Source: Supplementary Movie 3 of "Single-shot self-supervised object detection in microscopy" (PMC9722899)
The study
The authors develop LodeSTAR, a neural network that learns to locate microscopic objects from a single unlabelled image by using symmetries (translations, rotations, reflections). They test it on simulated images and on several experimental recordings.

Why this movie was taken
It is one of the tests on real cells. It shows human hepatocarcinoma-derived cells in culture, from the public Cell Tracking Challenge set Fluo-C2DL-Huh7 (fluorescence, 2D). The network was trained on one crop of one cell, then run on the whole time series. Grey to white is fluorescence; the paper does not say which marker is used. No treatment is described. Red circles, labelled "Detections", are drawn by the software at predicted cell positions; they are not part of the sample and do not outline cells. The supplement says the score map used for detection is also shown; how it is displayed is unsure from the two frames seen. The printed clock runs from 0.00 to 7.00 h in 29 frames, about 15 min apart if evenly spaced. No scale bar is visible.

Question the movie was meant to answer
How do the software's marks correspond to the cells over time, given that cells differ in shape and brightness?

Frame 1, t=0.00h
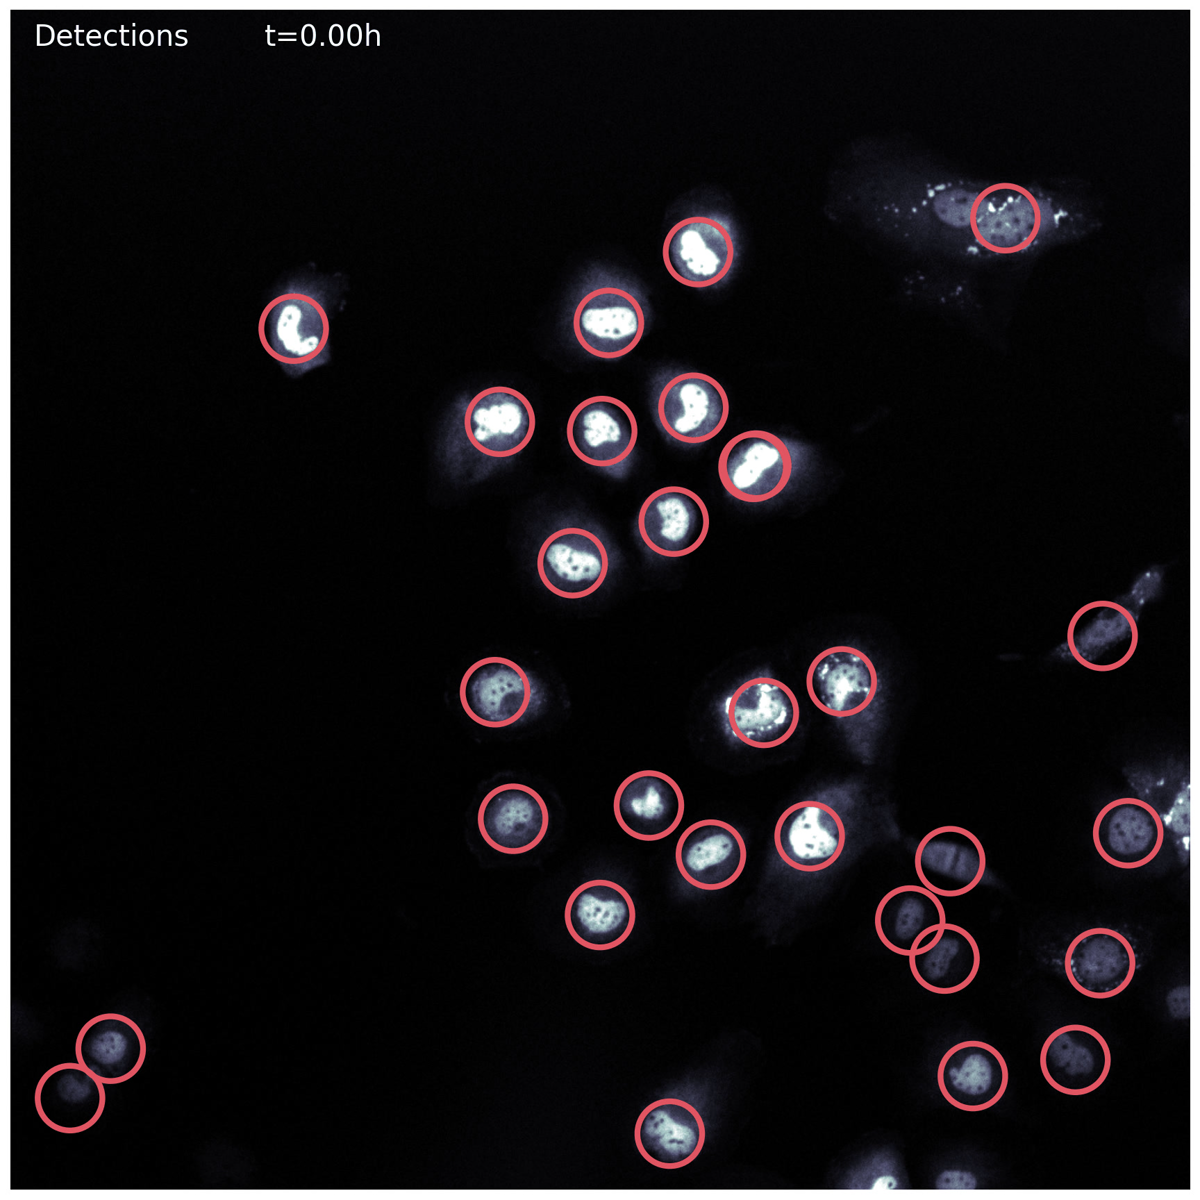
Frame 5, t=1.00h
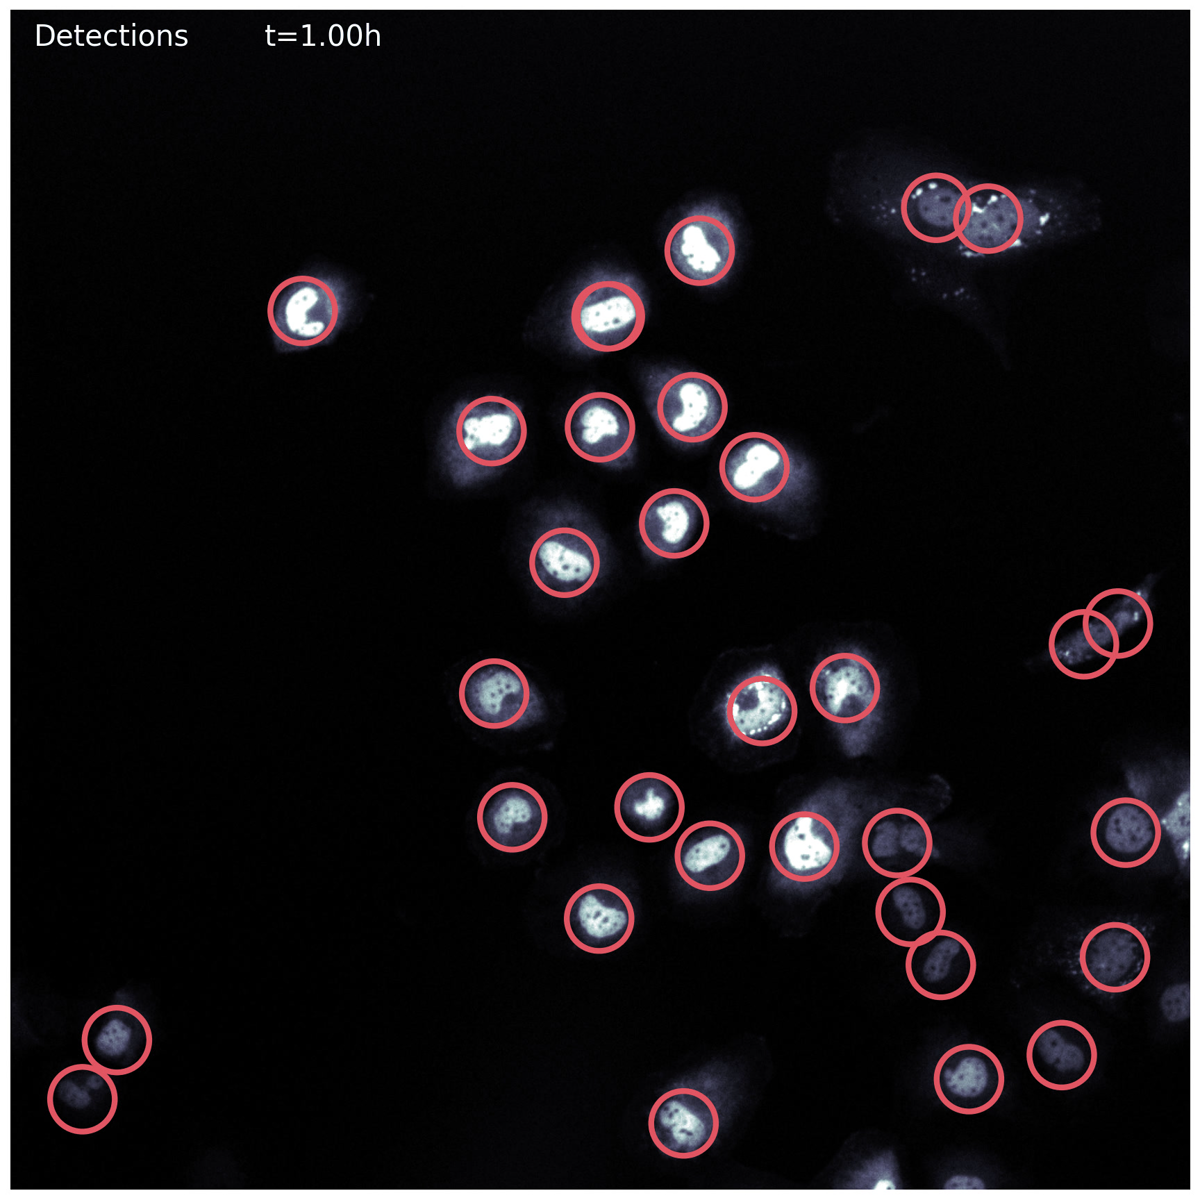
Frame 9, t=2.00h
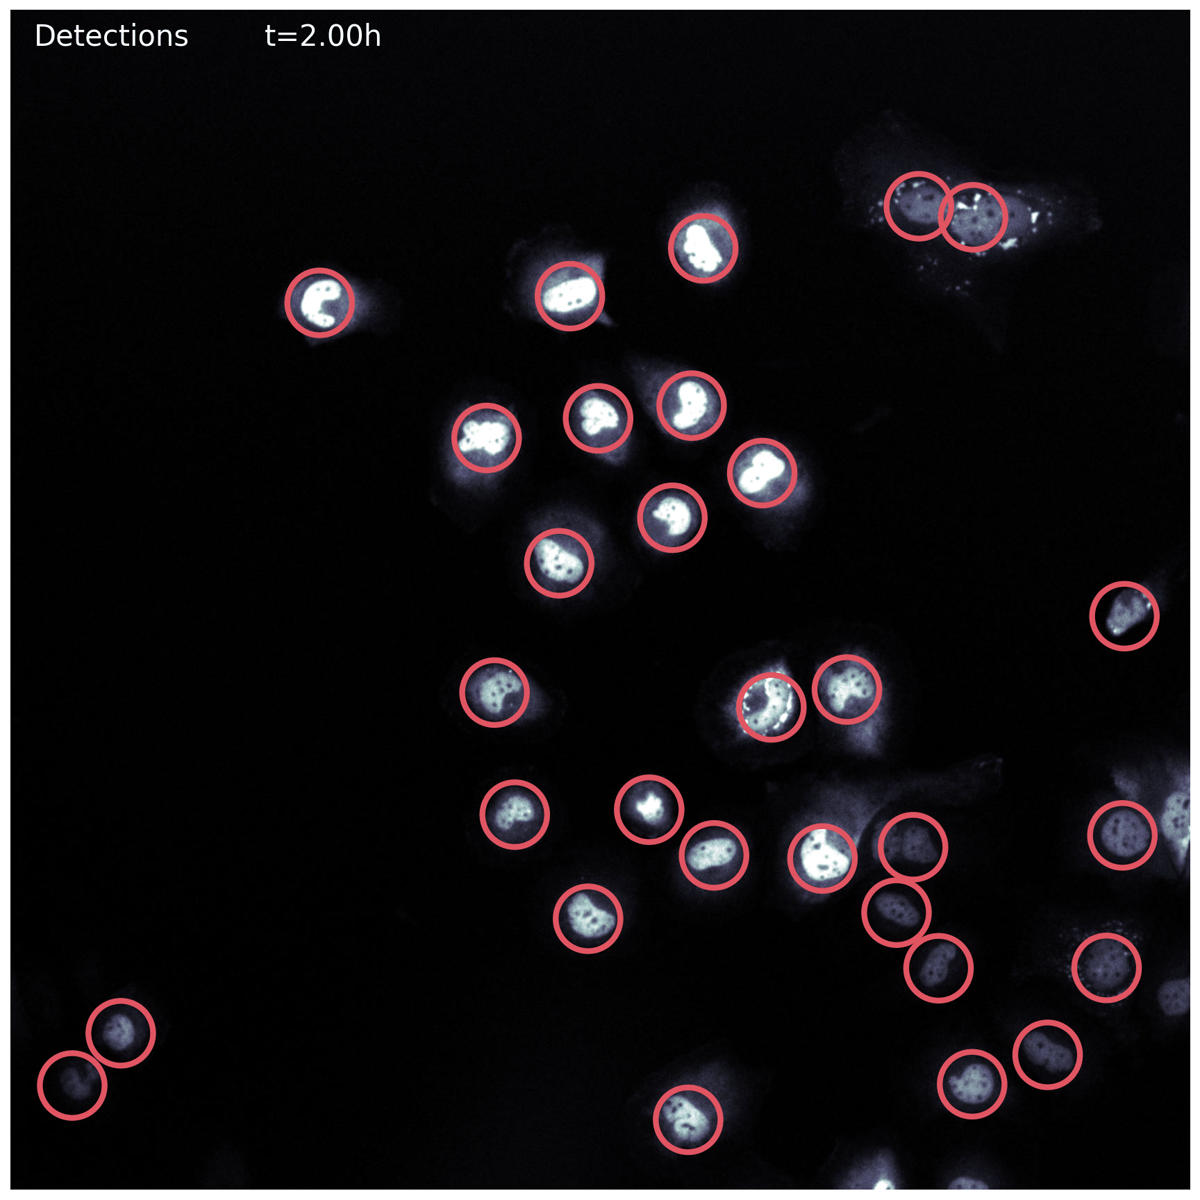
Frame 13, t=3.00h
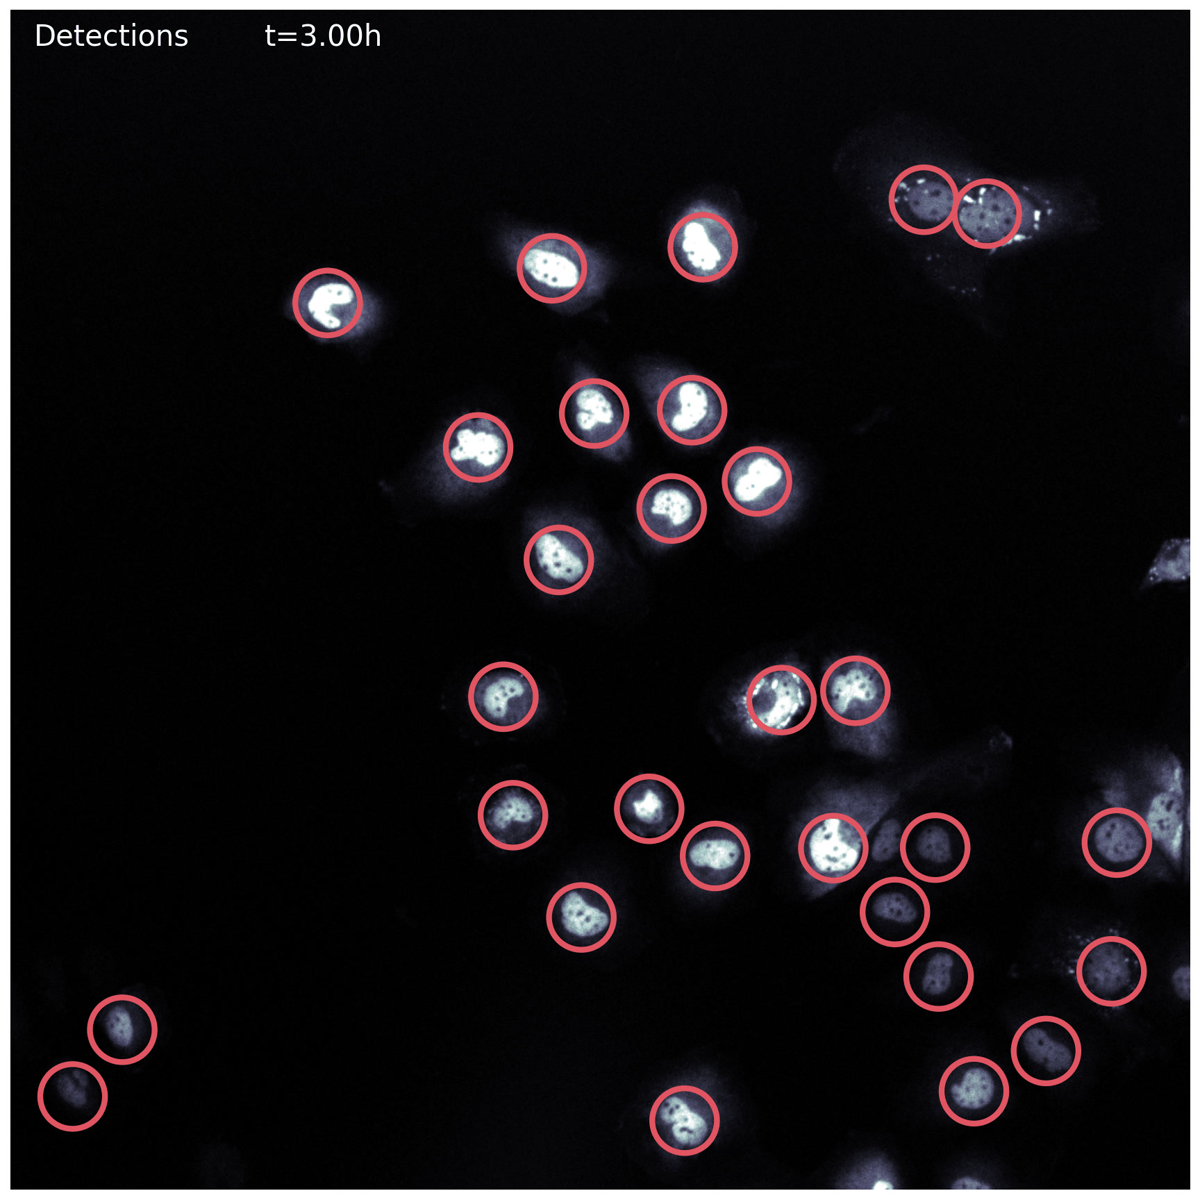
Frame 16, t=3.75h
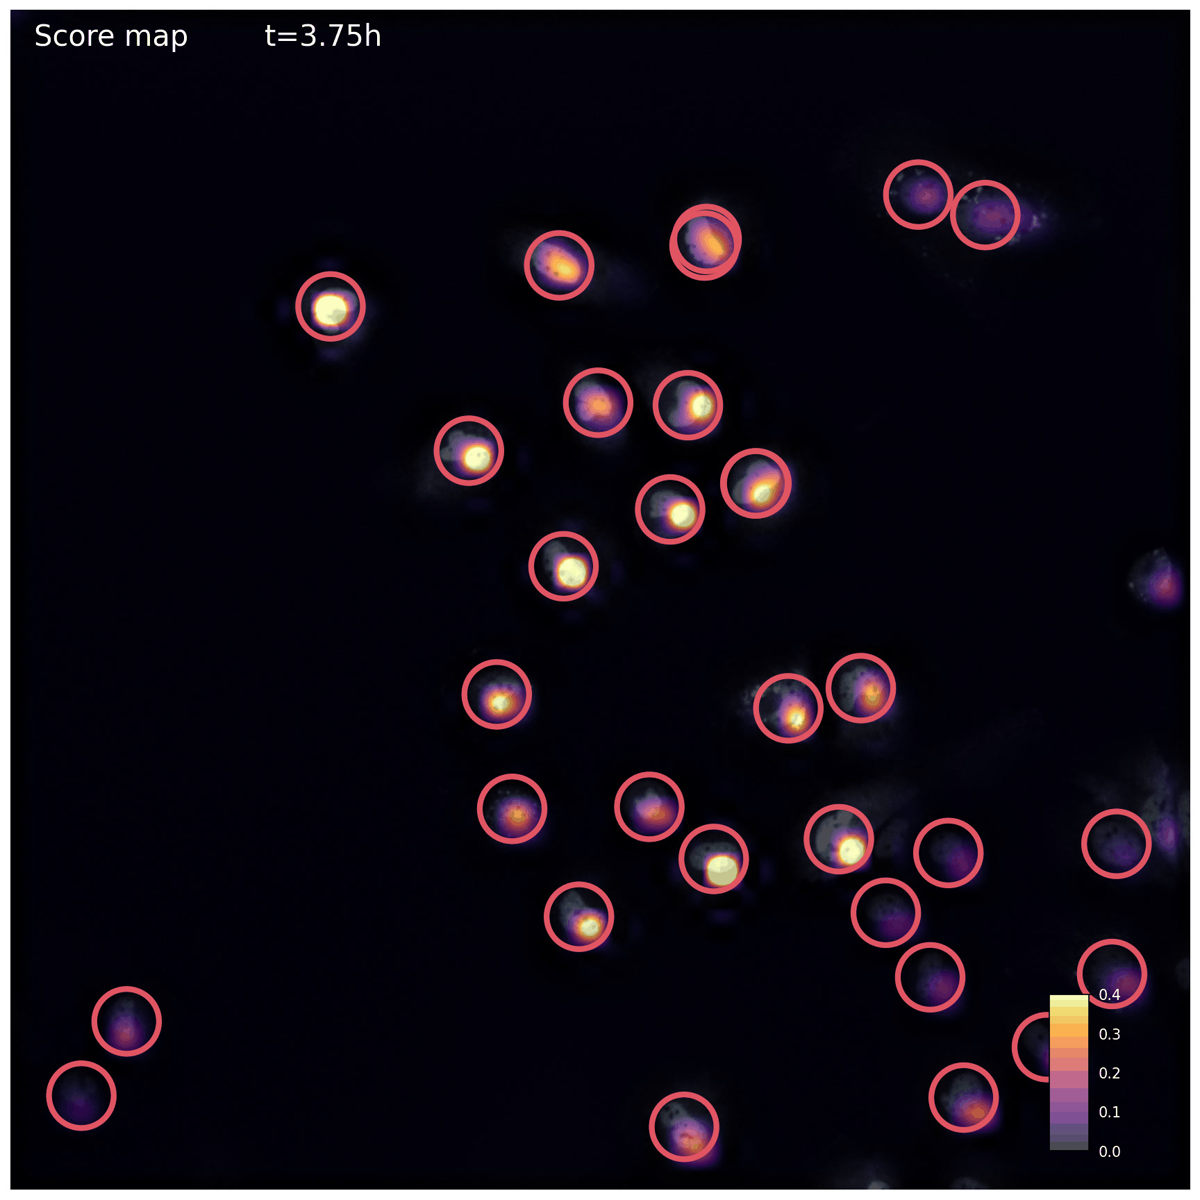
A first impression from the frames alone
Adjacent cells follow opposite granule courses: one clears within an hour, the other still has granules at 7 h. Seen: both cells carry bright cytoplasmic puncta at 0 h. The right-hand cell loses nearly all of them by 1 h and looks clear whenever fluorescence is shown afterwards. Its left-hand neighbour keeps them through 3.75 h and has them at 6.75-7 h. Known: the dataset is described as YFP-TIA-1, and TIA-1 marks stress granules that can dissolve. Inference: shared medium and illumination do not set the timing alone, so cell state (translation, eIF2alpha phosphorylation, cell cycle, infection or marker dose) probably does. Continuous persistence is unproven because the score map hides about 4.00-6.50 h.

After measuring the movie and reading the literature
Neighbouring cells clear stress-marker granules at different times
In a dish of human liver-cancer cells carrying a fluorescent stress-granule marker, one cell loses its bright cytoplasmic granules in a little over an hour while its neighbour is the only one of seven granule-bearing places in view that still clearly has them at seven hours, which fits earlier reports of stress granules coming and going in Huh7 cells.

What cannot be settled comes first. The movie hides fluorescence in frames 17-27, has one marker, and states no treatment. So the identity of the granules, the cause of their loss, and whether the left cell kept its granules without a break are all untested.

What is seen is one pair of neighbouring cells. Both begin with bright puncta in the cytoplasm around an indented nucleus. The right cell loses them over the first hour; a faint cluster remains at 1 h and none is visible at 1.25 h. The left cell keeps them. Outside the nucleus the right cell gives 9, 6, 6, 3, 3 blobs in the first five frames, then 0-2, and none at 3.25, 3.5 or 7 h. The left gives 7-12 through 3.5 h, except one frame covered by a second ring, and 9 at 7 h. Unmasked area, nuclear sharpness and field brightness stayed steady, which argues against occlusion, focus loss of the nucleus or bleaching. Granules alone leaving focus cannot be excluded without a z-stack. A first top-hat measure failed to separate the cells, and saturation prevents measuring brightness. One clears and one stays; 'opposite' overstates it.

Across the field I count seven granule-bearing sites at the start, and only one, the left cell, clearly has puncta at 7 h. The lower-right cell falls from 11 blobs to 1, more than fading would give; the upper-right pair looks clear at 7 h. The other evidence is weaker: the dim neighbour is too faint to test, the elongated cell moves to the frame edge, and the right-edge site shows bright patches again after its early loss. So loss is common here and its timing differs, but precise times exist for few cells.

The dataset is YFP-TIA-1 in hepatocarcinoma-derived cells. Stress granules dissolving cell by cell is the likeliest reading, about 75%; lasting aggregates in the left cell, or clearing and re-formation during the gap, remain open. Shared medium and light alone would not predict the difference, as the first reader said. The list of cell-state causes is untested.

The LodeSTAR paper uses these cells for detection only; Fig. 3g, the text passages and both supplements say nothing of granules. The nearest opened paper, PMC7552005, describes recurring, stochastic granule assembly and disassembly in HCV infection, and PMC4996823 places this in Huh7 cells treated with interferon. The original 2012 paper was not available. Neighbours out of step are what stochastic switching predicts, so this is real but ordinary. The raw public series would show the hidden hours.

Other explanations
Probabilities are not exclusive, since several concern only one cell.
1. Left cell's bodies are persistent TIA-1 aggregates or other bodies, not ordinary stress granules (about 20%): for, large, saturated and lasting; against, they rearrange and resemble the right cell's at 0 h. Not decidable.
2. Left cell cleared and re-formed granules in the hidden interval (about 15%): its 7 h bodies are fewer and more compact. Cannot be tested; it would be the known oscillation.
3. Right cell's granules moved out of focus (about 7%): against, loss on several sides, epi-fluorescence depth, sharp nucleus. No z-stack, so not excluded.
4. Left cell dying (5-10%): nucleus looks dimmer and bodies clumped at 7 h; it stays attached, and frame 29 is still blended with the score map.
5. Rings, bleaching, saturation or display change as the whole cause (under 5%): checks.

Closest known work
Nearest opened: PMC7552005, review by the Stoecklin/Ruggieri laboratories: recurring, stochastic stress granule assembly and disassembly in HCV infection, PKR versus GADD34. Same: granules come and go; stochastic switching predicts neighbours out of step. Differs: known infection, a summary, no neighbour pair in the passages read.
PMC4996823 (opened): places this in IFN-alpha-treated, HCV-infected Huh7 cells. Same cell line; treatment here is unstated.
PMC5225315 (opened): recalls 'few sporadically oscillating' granules in dengue-infected Huh7 cells.
PMC10333123 (opened): names the dataset YFP-TIA-1, epi-fluorescence, with between-cell signal heterogeneity and photobleaching; no granule dynamics in the passages read.
PMC6513825 (opened): HCV and GADD34/PP1 control.
PMC3873964 (Ruggieri 2012, the original): tried, not available; its movies and durations are unchecked, and that these challenge frames come from related work is only a recollection.
PMC9450892 (abstract opening only): clearance rates by live imaging under drug.
Left as new: only this individual pair's timing; no new kind of behaviour.

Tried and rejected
Top-hat area failed to separate the cells: right-cell area fell 135 to 37 by frame 6, then rose to 134, because nuclear edges and ring edges count. Replaced by Hessian blobs, then split into nuclear and extranuclear. Fixed boxes for other cells include nuclear texture: a box of granule-free nuclei gave 16-22 in frames 1-15, an empty box 0. Fixed right-cell cytoplasm box was crossed by a ring and is not used, so a gain of diffuse cytoplasmic signal was not measured. Score-map frames brightened fourfold: no fluorescence recoverable. First draft said the cells touch and gave the right-edge site as one simple clearing; closer views do not support either. A search for a stochastic-switch follow-up found nothing relevant.

